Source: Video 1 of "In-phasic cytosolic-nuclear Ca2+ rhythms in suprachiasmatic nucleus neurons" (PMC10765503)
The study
The authors image calcium in the nucleus and cytosol of neurons of the suprachiasmatic nucleus (SCN), the master circadian clock of mammals, over several days. They use cultured 200 µm coronal SCN slices from neonatal mice (4–6 days old), and in other experiments add drugs that block neuronal firing or calcium release from the endoplasmic reticulum.

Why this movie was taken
It is the basic dual-colour recording; the text cites it for slices imaged by spinning-disk confocal time-lapse, and no drug is mentioned. Neurons express two AAV-delivered calcium sensors under the human synapsin promoter: nucleus-targeted NLS-GCaMP6s (green) and cytosol-targeted NES-jRGECO1a (magenta; colours as in the paper's figures). Both get brighter when calcium rises; overlap looks white. Single merged panel showing the bilateral SCN. The paper's figures label the third ventricle and optic chiasm, but this movie carries no anatomical labels. Printed clock 0 to 95 hr, 96 frames, so about 1 h per frame. Scale bar 200 µm.

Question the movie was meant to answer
How do the nuclear and cytosolic calcium signals behave over several days, in single cells and across the slice, and how do they relate to each other?

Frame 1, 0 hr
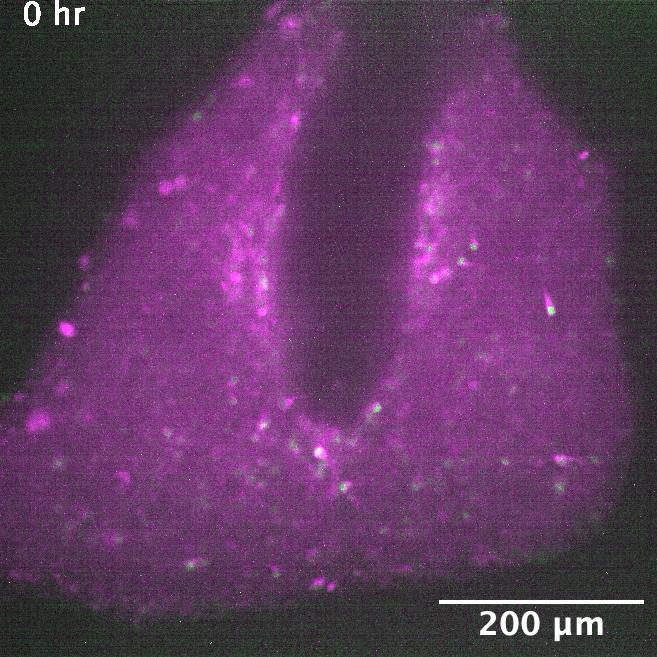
The suprachiasmatic nucleus is a paired cluster of small neurons, each with its own clock: CLOCK and BMAL1 drive Per and Cry genes, whose proteins repress them over roughly 24 h. From other work, this loop raises firing and cytosolic calcium in the circadian day, calcium entry and release from the ER contribute, and coupling between neurons, through VIP for instance, aligns their phases. Calcium can feed back on transcription through CREB, so it matters whether the nucleus follows the cytosol. Nuclear pores should let calcium equilibrate within seconds, but nuclear buffering or release could still make the two differ. Hourly sampling can follow daily rhythms, but not individual spikes.

At the start, most of the nucleus is probably in a low-calcium phase. NES-jRGECO1a gives a diffuse haze, likely neuropil plus out-of-focus cells, and few NLS-GCaMP6s nuclei stand out. The dark cleft is probably the third ventricle, with cytosol-bright cells clustered along its walls. Beneath its floor, scattered neurons carry both signals, some with a compact nuclear spot beside or within cytosolic signal, as expected if targeting works. These outliers may be out of phase, or simply express more sensor; one frame cannot separate calcium from expression.

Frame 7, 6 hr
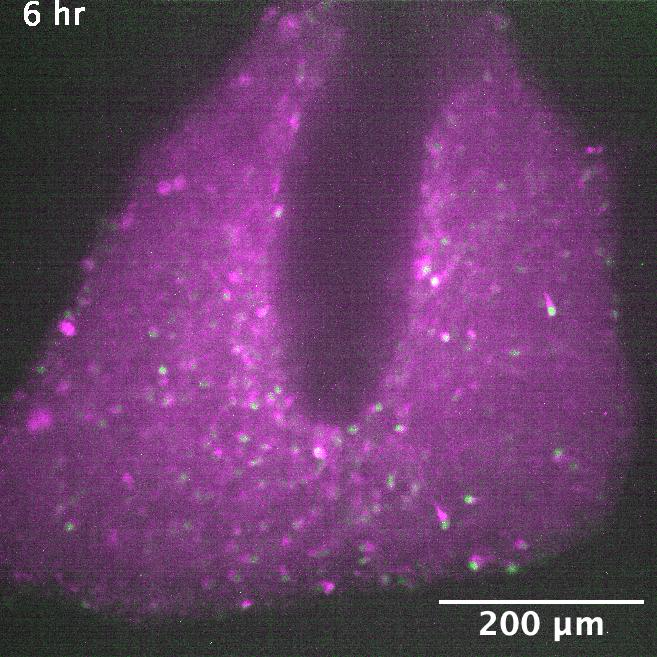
Many SCN neurons are entering their high-calcium phase, most likely the start of the circadian day, and nucleus and cytosol rise together. From about 3–4 hr, cells below and beside the ventricle floor brighten one after another, adding many compact NLS-GCaMP6s nuclei, often beside or within NES-jRGECO1a signal. A neuron with a short process in the ventral tissue, near-invisible at first, shows both sensors by 5 hr. Any lag is therefore close to or below what this sampling resolves, as expected if calcium passes freely through nuclear pores.

The rise is not simultaneous. The periventricular tissue is ahead: on one wall the upper cluster, bright at 0 hr, dims slightly while cells lower down gain nuclear signal to about 6 hr; along the other wall nuclear signal rises gently and levels off by 4–6 hr, with the ventral tissue still climbing. A few ventral cells bright at the start also dim. This favours phase differences over expression for those cells, and would fit the calcium wave reported in other SCN slices, which starts dorsomedially beside the third ventricle and passes ventrolaterally (PMC3666084), though six hours cannot establish a wave. Steadily bright cells, such as one just beneath the ventricle, could be strong expressers, arrhythmic or unhealthy.

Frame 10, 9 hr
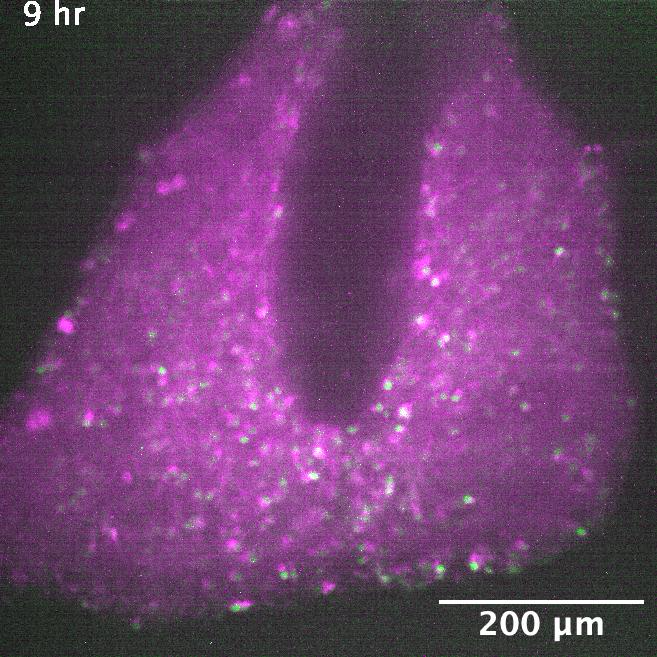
More SCN neurons are reaching high calcium, while individual cells leave it on their own schedules. From 7 hr, cells flanking and beneath the ventricle floor come up, most carrying both NLS-GCaMP6s and NES-jRGECO1a signal. Several are bright by 8 hr and stay so at 9 hr, suggesting sustained elevation rather than chance capture of a brief transient.

The ventral neuron with a process loses both signals between 7 and 8 hr, and a similar lateral neuron does so between 8 and 9 hr. Nucleus and cytosol thus appear to fall together as well as rise together, at hourly resolution. The ventral cell stayed bright only about three hours, short for a circadian day phase; it may be a sharp peak, a non-circadian episode, or damage or movement out of focus. Reappearance about a day later would favour the clock.

Recruitment also includes cells higher along one ventricular wall and in the lateral tissue, which weakens the simple dorsal-to-ventral sequence I suggested.

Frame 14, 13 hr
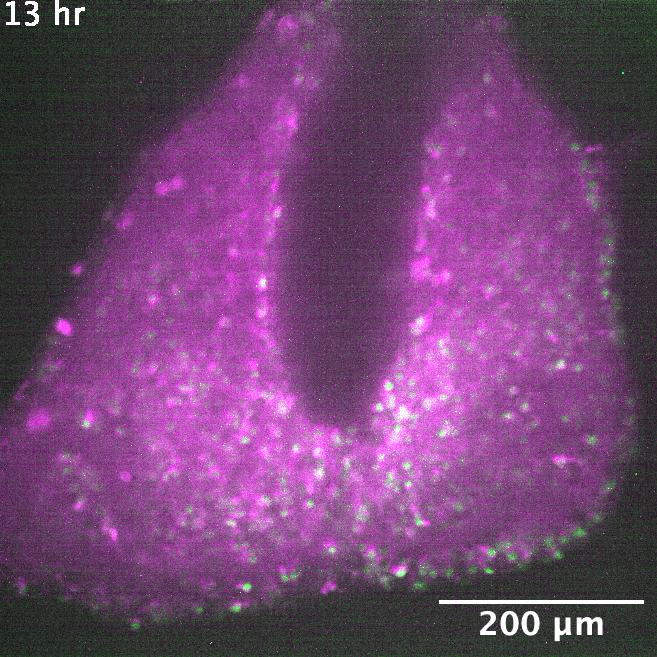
The SCN is moving from scattered early cells to a population-wide high-calcium phase, as expected if coupling holds most clocks loosely in phase. Tissue flanking and beneath the ventricle floor keeps brightening in both lobes, as single somata and as diffuse signal, probably neuropil and deeper cells, while the dorsal tissue changes little. One lobe is about an hour ahead, passing the midpoint of its rise near 8 hr and the other near 9 hr. NLS-GCaMP6s and NES-jRGECO1a build up together here.

Turnover continues within this rise. Just below the steadily bright cell beneath the ventricle, a neuron that had switched on at 7 hr loses both signals between 11 and 12 hr, a high phase of only about five hours. The steady cell itself stays bright throughout, so it remains a candidate strong or arrhythmic expresser. A nucleus farther ventral becomes bright by 11 hr and stays so.

Nucleus and cytosol do not match everywhere. Some cells high on one ventricular wall lose NLS-GCaMP6s but keep NES-jRGECO1a, while newly visible cells along the ventrolateral border are mainly nuclear. Differences in sensor expression, affinity or focus could explain this as well as compartmental calcium.

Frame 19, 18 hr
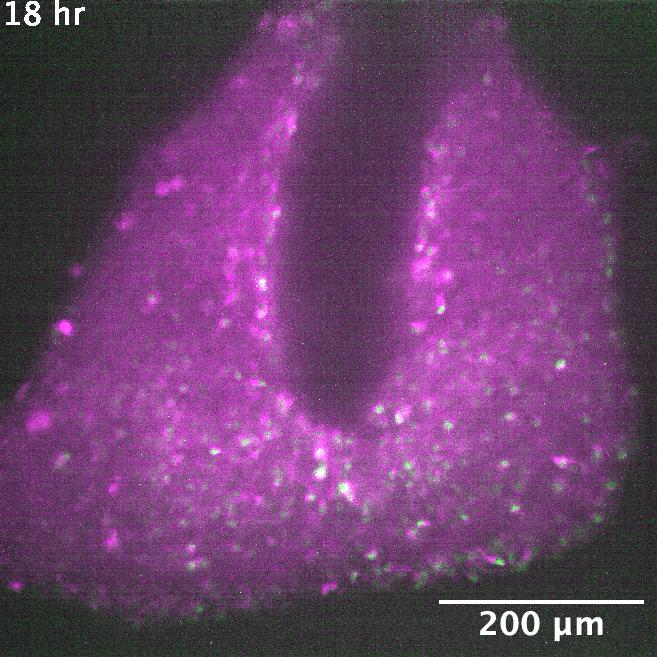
The SCN passes its population calcium peak, at about 14–15 hr, and most clocks then leave the high phase together. As firing and calcium entry wane, pumps and exchangers probably win over influx. The glow flanking the ventricle floor fades in both lobes from 16 hr, in NLS-GCaMP6s and NES-jRGECO1a alike, so nucleus and cytosol again appear coupled at this sampling. Many of the mainly nuclear cells along the ventrolateral border dim too, so their signal was changing rather than fixed by expression.

Other neurons rise against this trend, which argues against simple bleaching or global focus loss. Just beneath the ventricle, one cell appears at 13 hr, is strong by 14 hr and stays bright, and a neighbour becomes bright in both sensors by 17 hr: probably late-phased clocks. Higher along both ventricular walls, compact and mostly cytosol-bright cells stand out by 12–18 hr, and on one wall a neuron with a process is bright in both sensors from 14 hr. They could be early clocks starting the next cycle. A narrow strip beside the ventricle is phase-delayed in other slices (PMC5290527), however, so late clocks are equally likely; whether they fade before the next rise will decide.

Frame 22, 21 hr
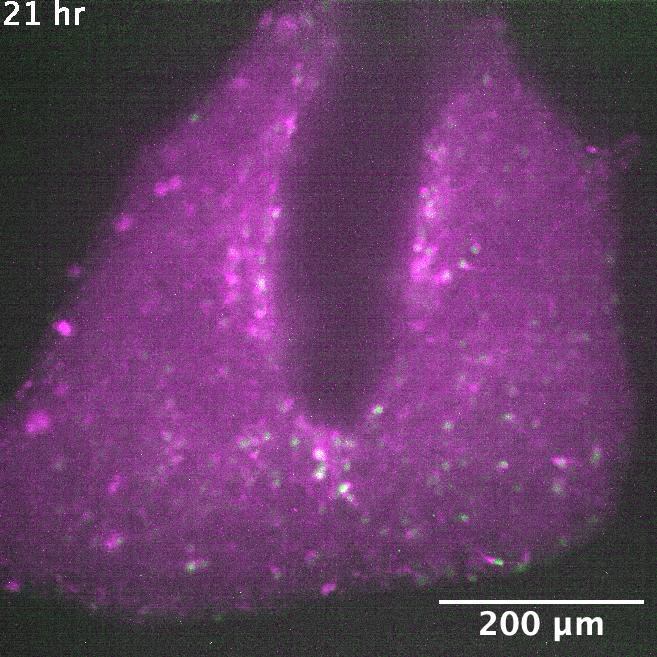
Most of the SCN is now settling into its low-calcium phase, as expected when firing and calcium entry stay low in the circadian night. Flanking and beneath the ventricle floor, the diffuse glow and most small NLS-GCaMP6s nuclei fade steadily in both lobes, and the mainly nuclear cells along the ventrolateral border largely drop out. Exit times remain individual: a neuron beside the ventricle floor loses both signals between 18 and 20 hr, while others nearby persist. The residual NES-jRGECO1a haze probably includes calcium-independent baseline fluorescence, so it need not mean that cytosolic calcium stays high while nuclear calcium falls.

The late-phased neurons just beneath the ventricle stay bright in both sensors, as do the clusters higher along its walls. Beside one wall, two neurons appear by 21 hr with compact nuclear signal, one with a cytosolic process. This returns the tissue to a pattern resembling 0 hr, with periventricular cells active against a quiet ventral population. A roughly daily cycle fits, but the next ventral rise must confirm it.

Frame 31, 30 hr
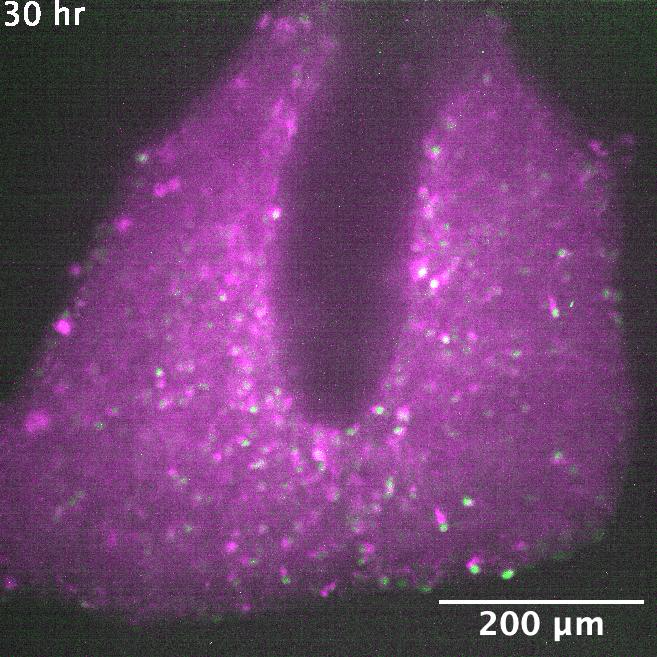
The SCN is beginning a second calcium cycle. The ventral population reaches its trough at about 24 hr, and two late-phased neurons beneath the ventricle dim between 23 and 25 hr; a neighbour stays bright. The tissue along the ventricular walls then brightens by 26 hr, its nuclear signal peaking at about 28–29 hr, and many cells flanking and beneath the floor follow by 28–30 hr, in one lobe about three hours before the other near the floor. This return, about a day after the first ventral rise, supports circadian control, and the dorsal-to-ventral sequence I had doubted is clearer now. Coupling could carry it, but so could fixed regional phase differences. Some compact wall cells bright at 12–21 hr fade as the wall glow begins, so early and late clocks probably lie side by side there.

The lateral neuron with a process, dark since 9 hr, is bright in both sensors again at 24 hr, hours before its surroundings. The ventral one appears between 28 and 30 hr, probably the cell seen at 5–7 hr, which argues against damage; faint cytosolic signal precedes its nuclear signal by an hour, a real lag or a sensor difference. The early wall glow carries NLS-GCaMP6s and NES-jRGECO1a together.

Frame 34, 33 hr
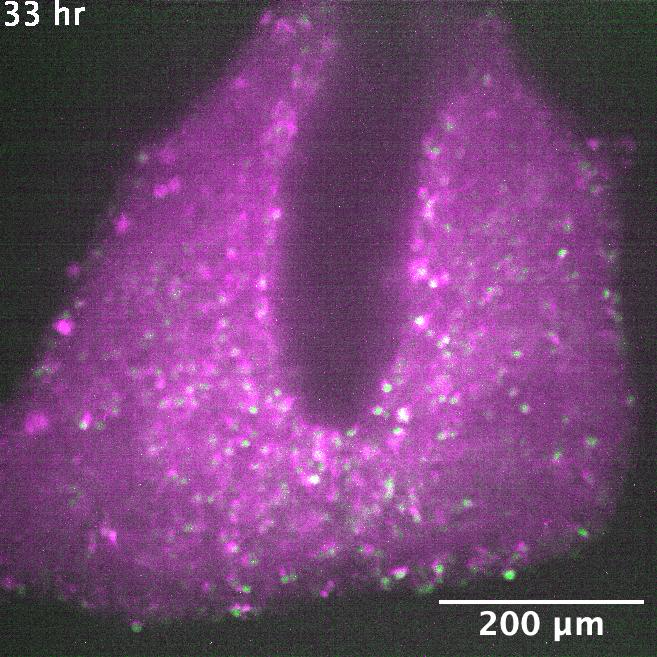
The ventral SCN population is climbing through its second high-calcium phase. The tissue flanking and beneath the ventricle floor fills in steadily in both lobes, with NLS-GCaMP6s nuclei and NES-jRGECO1a signal building together and recruitment extending laterally. Two cells at and below the floor are bright by 31 hr and stay so. Meanwhile, some early cells higher on the ventricular walls dim, so activity continues to shift ventrally and laterally.

The ventral neuron with a process gives clear single-cell timing: it stays bright to 32 hr, then loses both signals by 33 hr. Its earlier loss came between 7 and 8 hr, so, assuming it is the same cell, its exits are about 25 h apart. The lateral neuron with a process dims at 31 hr and is gone by 32 hr, about 23 h after its loss at 8–9 hr. Both favour circadian high phases of fixed, different timing over random episodes. Nucleus and cytosol again leave together at hourly resolution.

Along the ventral border, one of a bright pair disappears by 33 hr while its partner stays bright and several neighbours come up, so adjacent neurons probably keep different phases despite coupling.

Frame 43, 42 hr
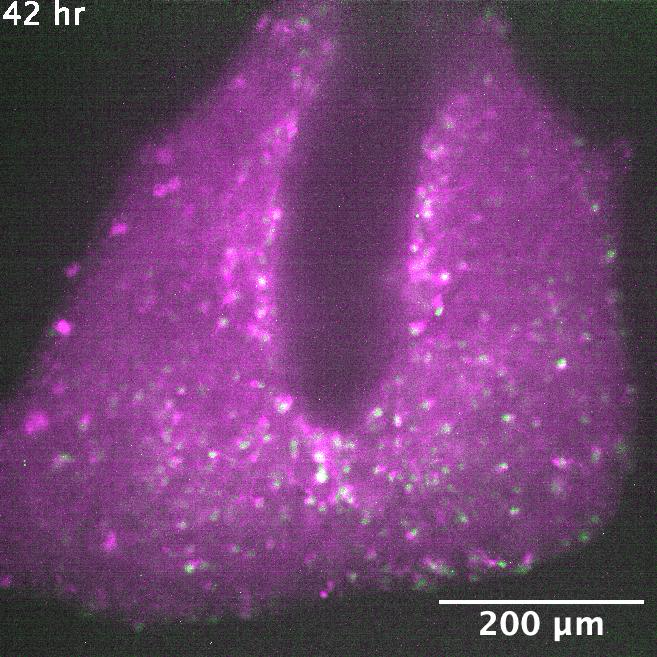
The SCN completes a second population calcium peak and starts down again, with its regions repeating nearly the same order as a day before. Tissue flanking the ventricle floor is brightest at about 36–38 hr, with one lobe filling in slightly later than the other, then fades in both by 42 hr. The earlier peak was at 14–15 hr, so the population period is about 23 h. NLS-GCaMP6s and NES-jRGECO1a again rise and fall together.

The mainly nuclear cells along the lateral border also return, strongest near 36–39 hr and mostly dim by 42 hr. Their repeated nuclear bias is probably a stable property of these cells or of their sensor expression, rather than a passing nuclear event.

As most cells decline, neurons just beneath the ventricle strengthen from 37 hr and stay bright, matching the late-phased cells of the first cycle. Along the ventricular walls, nuclear signal is near its low point and cytosolic signal is flat, so the walls stand out because the tissue around them fades. Compact cells there, bright at 12–21 hr and dim during the wall glow of 26–30 hr, are up again, so some wall neurons keep a ventral-like phase beside early neighbours. Coupling therefore appears to maintain staggered phases rather than full synchrony.

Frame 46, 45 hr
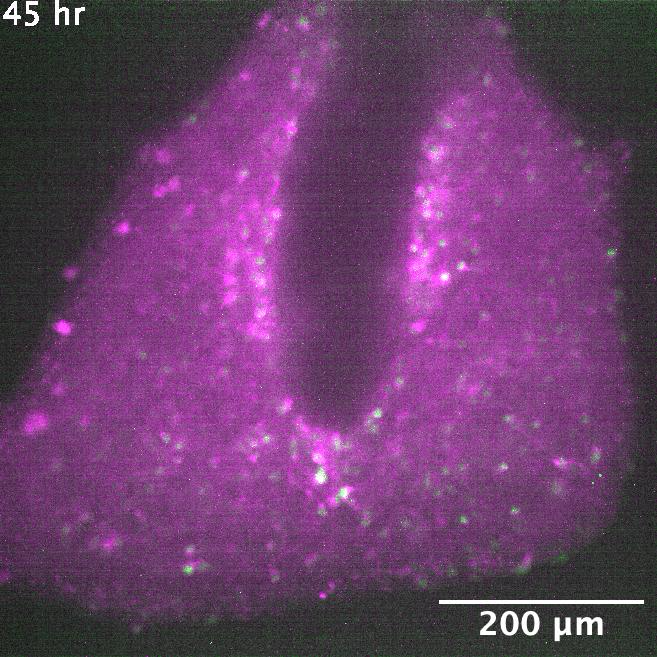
The ventral SCN drops into its second low-calcium phase, again neuron by neuron rather than all at once. Two cells flanking the ventricle floor lose both NLS-GCaMP6s and NES-jRGECO1a signal between 42 and 43 hr. A bright lateral neuron and one on the ventricular wall do so between 43 and 44 hr, and the diffuse glow in both lobes is largely gone by 45 hr. The single-cell exits are steeper than the smooth population decline, which is probably the sum of many staggered, abrupt falls.

Calcium stays high in the periventricular clusters and the late-phased neurons beneath the ventricle, one of which becomes more prominent from 43 hr, so bleaching or focus loss cannot explain the ventral fall. Beside one wall, neurons with compact nuclear signal emerge by 44–45 hr, one with a cytosolic process. They resemble the pair seen at 21 hr and are probably the same cells returning about a day later. Nuclear calcium therefore rises in these wall neurons too, despite their neighbours' cytosolic bias.

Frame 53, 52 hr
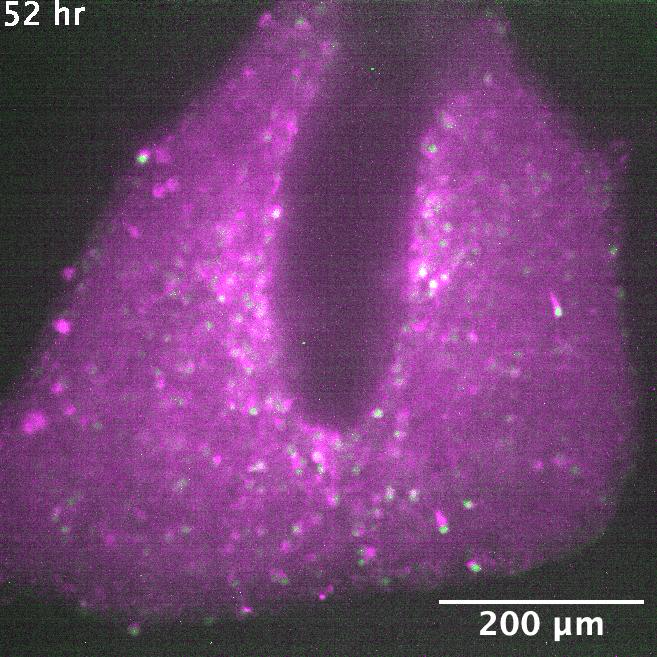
The SCN passes its second ventral trough, at about 47 hr, and starts a third calcium cycle, again from the periventricular regions. The two bright late-phased neurons beneath the ventricle leave the high phase, one dimming between 46 and 48 hr and its neighbour by 50 hr. Comparable cells fell at 23–25 hr, so their exits recur about a day apart. From 48 hr the wall clusters broaden into the adjacent tissue and extend down toward the floor, more strongly in one lobe, with NLS-GCaMP6s nuclei multiplying amid the NES-jRGECO1a signal. This repeated order points to stable regional phases; it still does not show that a signal propagates between them.

The ventral neuron with a process reappears at 52 hr with both sensors, after appearances by 5 hr and between 28 and 30 hr; if it is one cell, its clock runs at roughly 23–24 h. The lateral neuron with a process shows faint, mainly cytosolic signal at 47 hr and both signals by 48 hr, about a day after its return at 24 hr, but one dim frame cannot establish a nuclear delay. A neuron at the dorsolateral edge, visible but weaker at 28–33 hr, becomes bright in both sensors at 49 hr, about 21 h later and out of step with the ventral population.

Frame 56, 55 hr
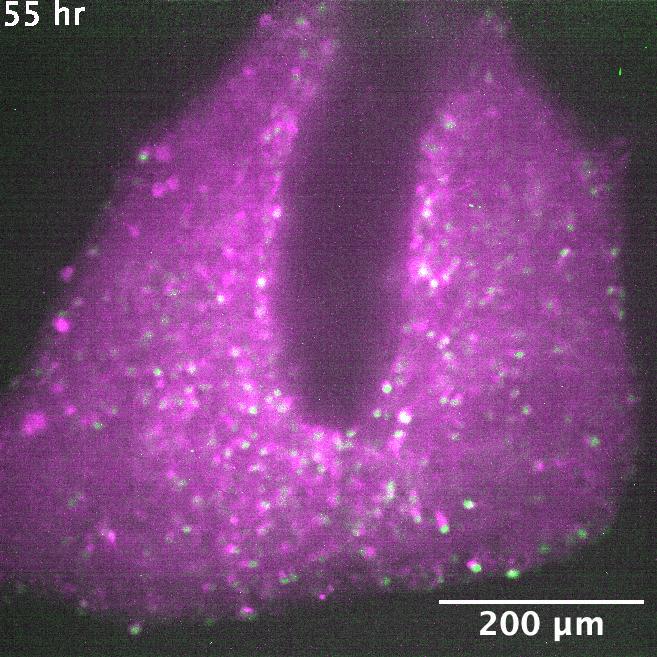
The ventral SCN is climbing into its third high-calcium phase, about 23 h after the same regions last filled. Cells flanking and beneath the ventricle floor come up steadily from 53 to 55 hr, with NLS-GCaMP6s nuclei and NES-jRGECO1a signal building together, while the wall cluster in one lobe loses much of its glow. Individual onsets are steeper than this regional rise: one cell beside the floor becomes bright in both sensors by 53 hr and another just above it by 54 hr, and both stay bright. The clocks probably switch individual neurons fairly abruptly, with their staggered timing producing the smoother population rise.

The lateral neuron with a process, high since 48 hr, weakens in both sensors at 54 hr and is gone by 55 hr. It was also lost at 8–9 hr and at 31–32 hr, so, if it is one cell, its exits come about 23 h apart. It leaves as its neighbours are recruited, so coupling tolerates this early phase. The ventral neuron with a process remains bright.

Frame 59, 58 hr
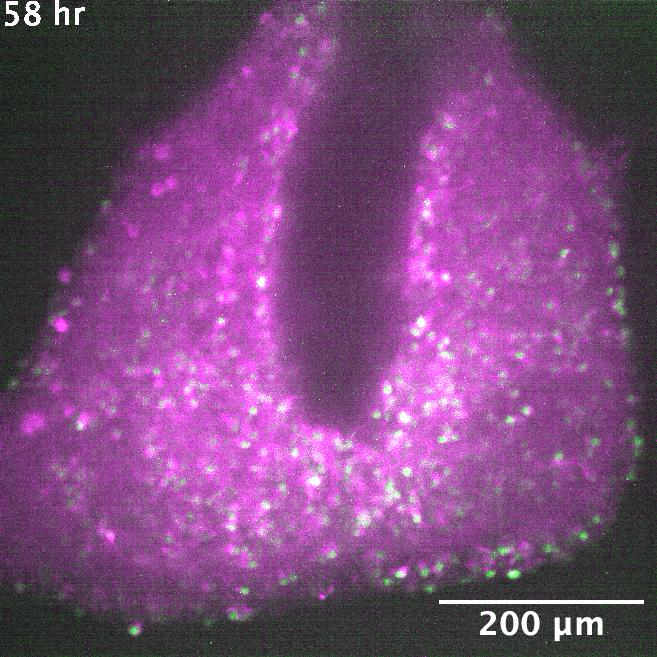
The ventral SCN is approaching its third calcium peak. The region flanking and beneath the floor fills with NLS-GCaMP6s nuclei and NES-jRGECO1a signal, while part of one wall cluster fades. The lobe that lagged in the second cycle lags again: near the floor it reaches half its rise at about 55 hr, roughly three hours after the other lobe, as expected if regional phases are stable.

The ventral neuron with a process supplies a third exit: both signals persist to 56 hr and are gone by 57 hr. After losses at 7-8 and 32-33 hr, the intervals are about 25 and 24 h, strong support for a single-cell circadian rhythm if this is the same neuron. A neighbour drops out in the same hour, while a cell below the floor and another on the wall become bright in both sensors by 57 hr and stay so.

Mainly nuclear cells along the ventral and lateral border multiply from 56 hr. Their third return strengthens the case for a stable nuclear bias, though low cytosolic sensor expression remains possible.

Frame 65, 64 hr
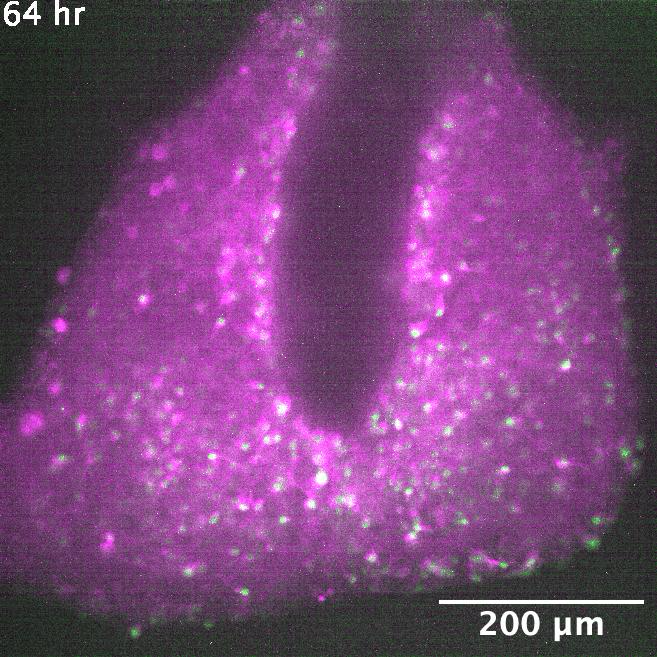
The SCN passes its third population calcium peak and begins leaving the high phase. Tissue flanking and beneath the ventricle floor is brightest at about 59-61 hr, then its diffuse glow fades by 64 hr in NLS-GCaMP6s and NES-jRGECO1a alike. After peaks near 14-15 and 36-38 hr, this puts the population period at about 23 h, with little sign of the clocks drifting apart over three cycles. The mainly nuclear cells along the lateral border stay strong until about 61 hr and largely dim by 64 hr, while those along the ventral border thin out more slowly, a third return and loss.

Late-phased neurons just beneath the ventricle rise against this trend. One bright cell there fades by 60 hr as a cell below it brightens; by 62 hr an immediate neighbour is intensely bright in both sensors and stays so. The same succession ran at 11–14 hr and 35–37 hr, so these close neighbours keep fixed, different phases, set partly within each neuron rather than by position alone. A lateral neuron also comes up by 61 hr. The mostly cytosol-bright wall clusters hold steady, with their nuclear signal near its low point, and stand out as the ventral glow recedes.

